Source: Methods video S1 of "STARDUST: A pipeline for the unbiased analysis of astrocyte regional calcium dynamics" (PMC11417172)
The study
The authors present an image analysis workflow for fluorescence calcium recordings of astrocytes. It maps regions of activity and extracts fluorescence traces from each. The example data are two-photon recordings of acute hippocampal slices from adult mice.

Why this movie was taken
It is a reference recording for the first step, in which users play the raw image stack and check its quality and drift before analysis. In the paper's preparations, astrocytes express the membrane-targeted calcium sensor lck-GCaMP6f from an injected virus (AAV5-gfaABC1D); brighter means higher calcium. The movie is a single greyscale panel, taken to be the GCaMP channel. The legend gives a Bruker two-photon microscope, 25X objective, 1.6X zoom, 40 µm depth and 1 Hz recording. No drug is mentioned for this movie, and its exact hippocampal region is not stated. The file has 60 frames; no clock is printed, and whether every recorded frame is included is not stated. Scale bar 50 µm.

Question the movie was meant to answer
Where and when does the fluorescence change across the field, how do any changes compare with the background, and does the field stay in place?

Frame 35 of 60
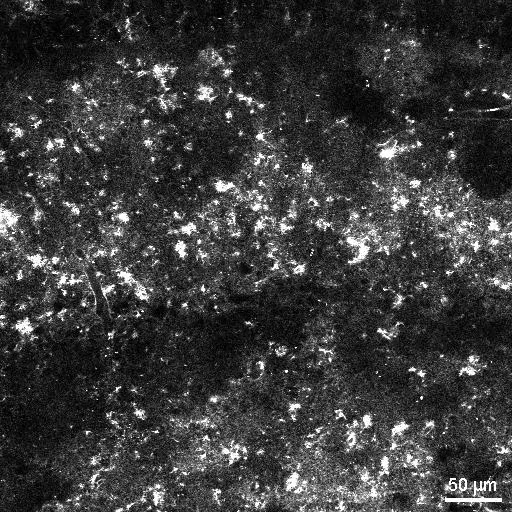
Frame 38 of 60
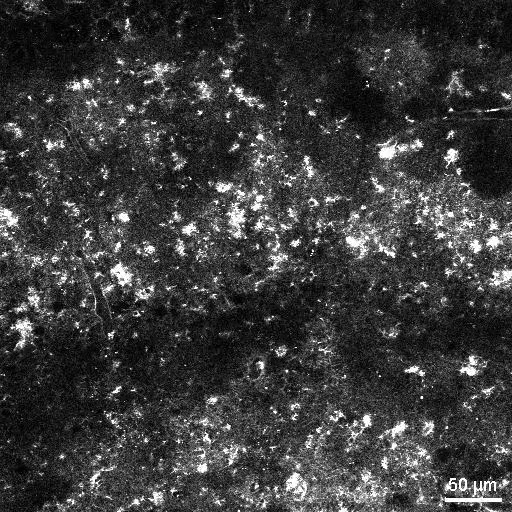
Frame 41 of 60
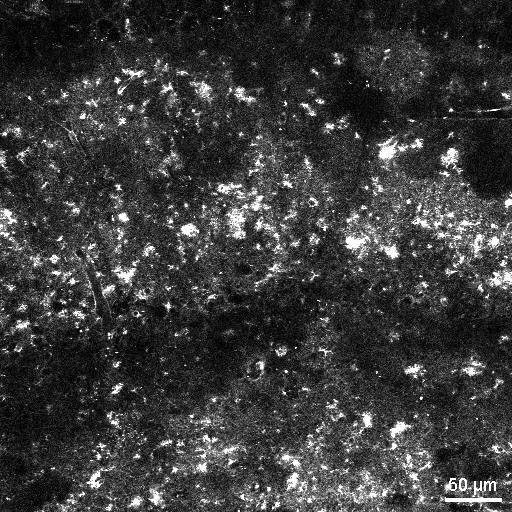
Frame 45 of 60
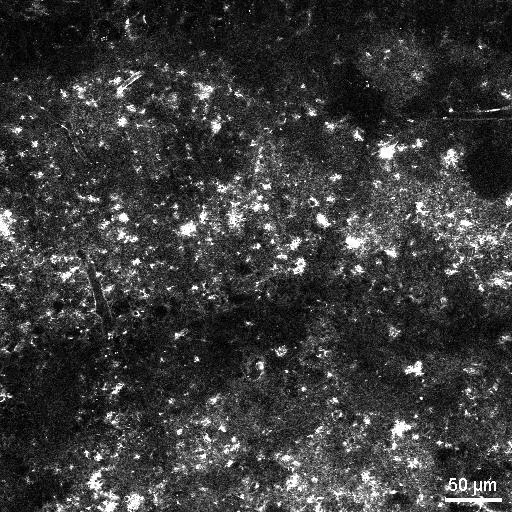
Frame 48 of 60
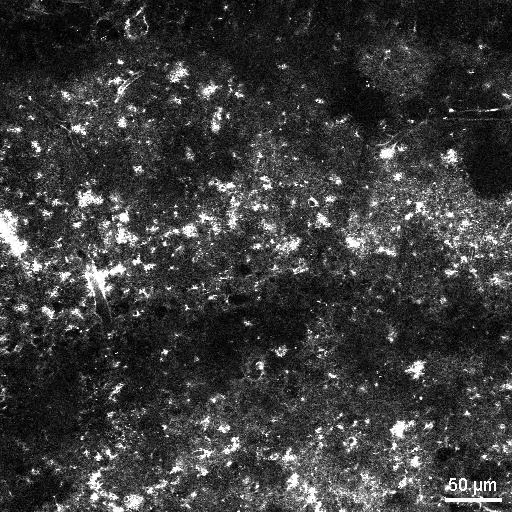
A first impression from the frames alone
One perivascular patch activates twice, but the endfoot sheath joins only once. Around frames 36-39 a strand beside the left-hand vessel contracts into a bright patch roughly 20 µm wide next to the wall, and the sheath stays at rest. From frames 47-48 a patch in nearly the same place lights again, and this time the vessel walls flare within a frame. The notes describe both events but do not pair them. If it is the same process, a large local calcium rise is not enough to recruit the endfoot. The coupling may depend on the state of the endfoot (store refilling, IP3 level), on a separate input to it, or on which branchlet fires. Because the larger, slower first event fails and a small fast one succeeds, simple diffusion of calcium from patch to endfoot is less likely. That the two patches belong to one cell is inference.

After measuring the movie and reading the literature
Calcium patch and vessel wall usually flare separately
In one mouse brain slice, a patch of astrocyte calcium activity near a small vessel lit up three times in a minute and the vessel wall flared along with it only once, but which of the two started that joint flare cannot be told at one picture per second.

Astrocytes wrap vessels with endfeet and fill nearby neuropil with fine branches. The first reader proposed that one patch beside the left vessel fired twice and recruited the vessel wall only the second time, so that coupling depends on endfoot state.

What cannot be tested comes first. There is no cell or vessel marker, imaging is one plane at 1 Hz, and nothing reports store or IP3 state. With one vessel and five events, patch-wall coupling does not clear chance: circular-shift P is 0.07-0.08, and an onset coincidence this close occurs in 30% of rotations.

The contrast itself is seen. The field is stable. A strand condenses into a patch about 21 um wide, peaking in frame 38. Wall, cuff and lumen changes then are at most about 10% of the frame 48-50 flare, which the same regions detect at 6.7-35 SD. A right-wall rise of about 6% is nominally above its error.

The pairing is weaker than described. Patch 1 ends about 11 um from the wall. The two patches share about half of patch 1, and the rest is silent in event 2. The shared core also fired in frames 2-5 without the wall, and the wall flared weakly in frames 10-14 beside another blob without the patch. So the wall joined 1 of 3 patch events, and the patch joined 1 of 2 wall events. Event 2 is larger at its peak, not smaller, though slower-then-faster is right.

The order in event 2 is mixed. A seed in the patch reaches half-rise at frame 47.05, before the right wall at 47.44 and the arm at 47.61, which favours the first reader. Yet the wall begins in the same frame with a dark gap between them, and the bulk of the patch rises and peaks later. Sub-frame timings rest on interpolation at 1 Hz and cannot settle direction. A shared input is also possible, since new activity elsewhere on the left peaks in frame 47.

The best reading is of local domains often active separately and once together. Non-coincidence is seen; independence, cell identity and cause are not.

The source paper does not report it. Spontaneous endfoot events that expand towards or away from vessels are known with the same sensor, as are independent-looking compartments. What remains is one small hippocampal example; mmc2 is too dim to repeat it. Faster volumetric imaging with sparse labelling is needed.

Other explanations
1. Branch patch sometimes triggers the endfoot, with success depending on state or on which branchlet starts (first reader). For: seed at 48% of peak in frame 47 when the right wall is at 18% and left wall, cuff and arm about 0. Against: wall blush begins in the same frame with the gap unlit; the core fired twice without the wall; the wall fired once without the patch. Seen: failure and one co-activation. Untested: state gating. About 20%.

2. Shared local input recruits both. For: newly active pixels on the left outside the event box peak at frame 47 (984, against at most 726 outside frames 47-49) and stay high at 48-49. Against: a separate left-edge flare contributes, z is only about 2, no stimulus was recorded. About 15%.

3. Wall drives patch in event 2. For: outer patch and core peak after the wall. Against: seed and arm do not lag the wall at half-rise, so peak order may only reflect slower decay. About 5% as a cause.

4. Artefact (drift, focus, glare, blended frames). Drift excluded; frame-47 fractions differ between ROIs, so it is not a simple blend. Against that confidence: lag-1 noise correlation 0.32, so stable texture or compression could shift sub-frame timings; the lumen brightens with the wall (40 to 179), so glare or wall out of plane affects outlines. About 5%.

Different cells for patches 1 and 2 would remove the 'failure' altogether; untestable here.

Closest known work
Nearest: PMC10066375 (opened). Same: AAV2/5-GfaABC1D-Lck-GCaMP6f, acute mouse slices, 1 frame/s; spontaneous endfoot events, static or expanding, moving towards or away from the vessel. Differs: striatum, confocal, vessels labelled, events more than 5 um from the vessel excluded, no repeated patch compared with its endfoot. Left as new: only this single paired example in hippocampal neuropil.

PMC7758506 (opened): awake cortex; hot spots in endfeet, with endfoot, process and soma signals appearing independent in one instance. Differs: sensory-evoked.

PMC11649242 (opened): soma recruited once over about 23% of the arbor is active. Same idea of local activity failing or succeeding to spread; differs in soma instead of endfoot, cortex in vivo.

PMC12204480 (opened): spontaneous transients scored separately in soma, processes, microdomains and endfeet; about 90% of endfeet active in control mice. In the passages read, no paired endfoot-branch timing.

PMC9548438 (opened in part) and PMC4340203 (opened in part): background only. PMC9650392: abstract opening only.

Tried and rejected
Drift and repeated or blended frames. A hidden wall rise in frames 35-40, bounded at about 10% of the later flare. My earlier reading that event 2 spread mainly from wall to patch: withdrawn, because the seed leads at half-rise and arm and wall rise together. Patch-wall coupling against circular shifts: P 0.07-0.08, and 30% for onset coincidence, so not established. Repetition in mmc2: too dim to test. First scale-bar search failed on threshold and was redone.

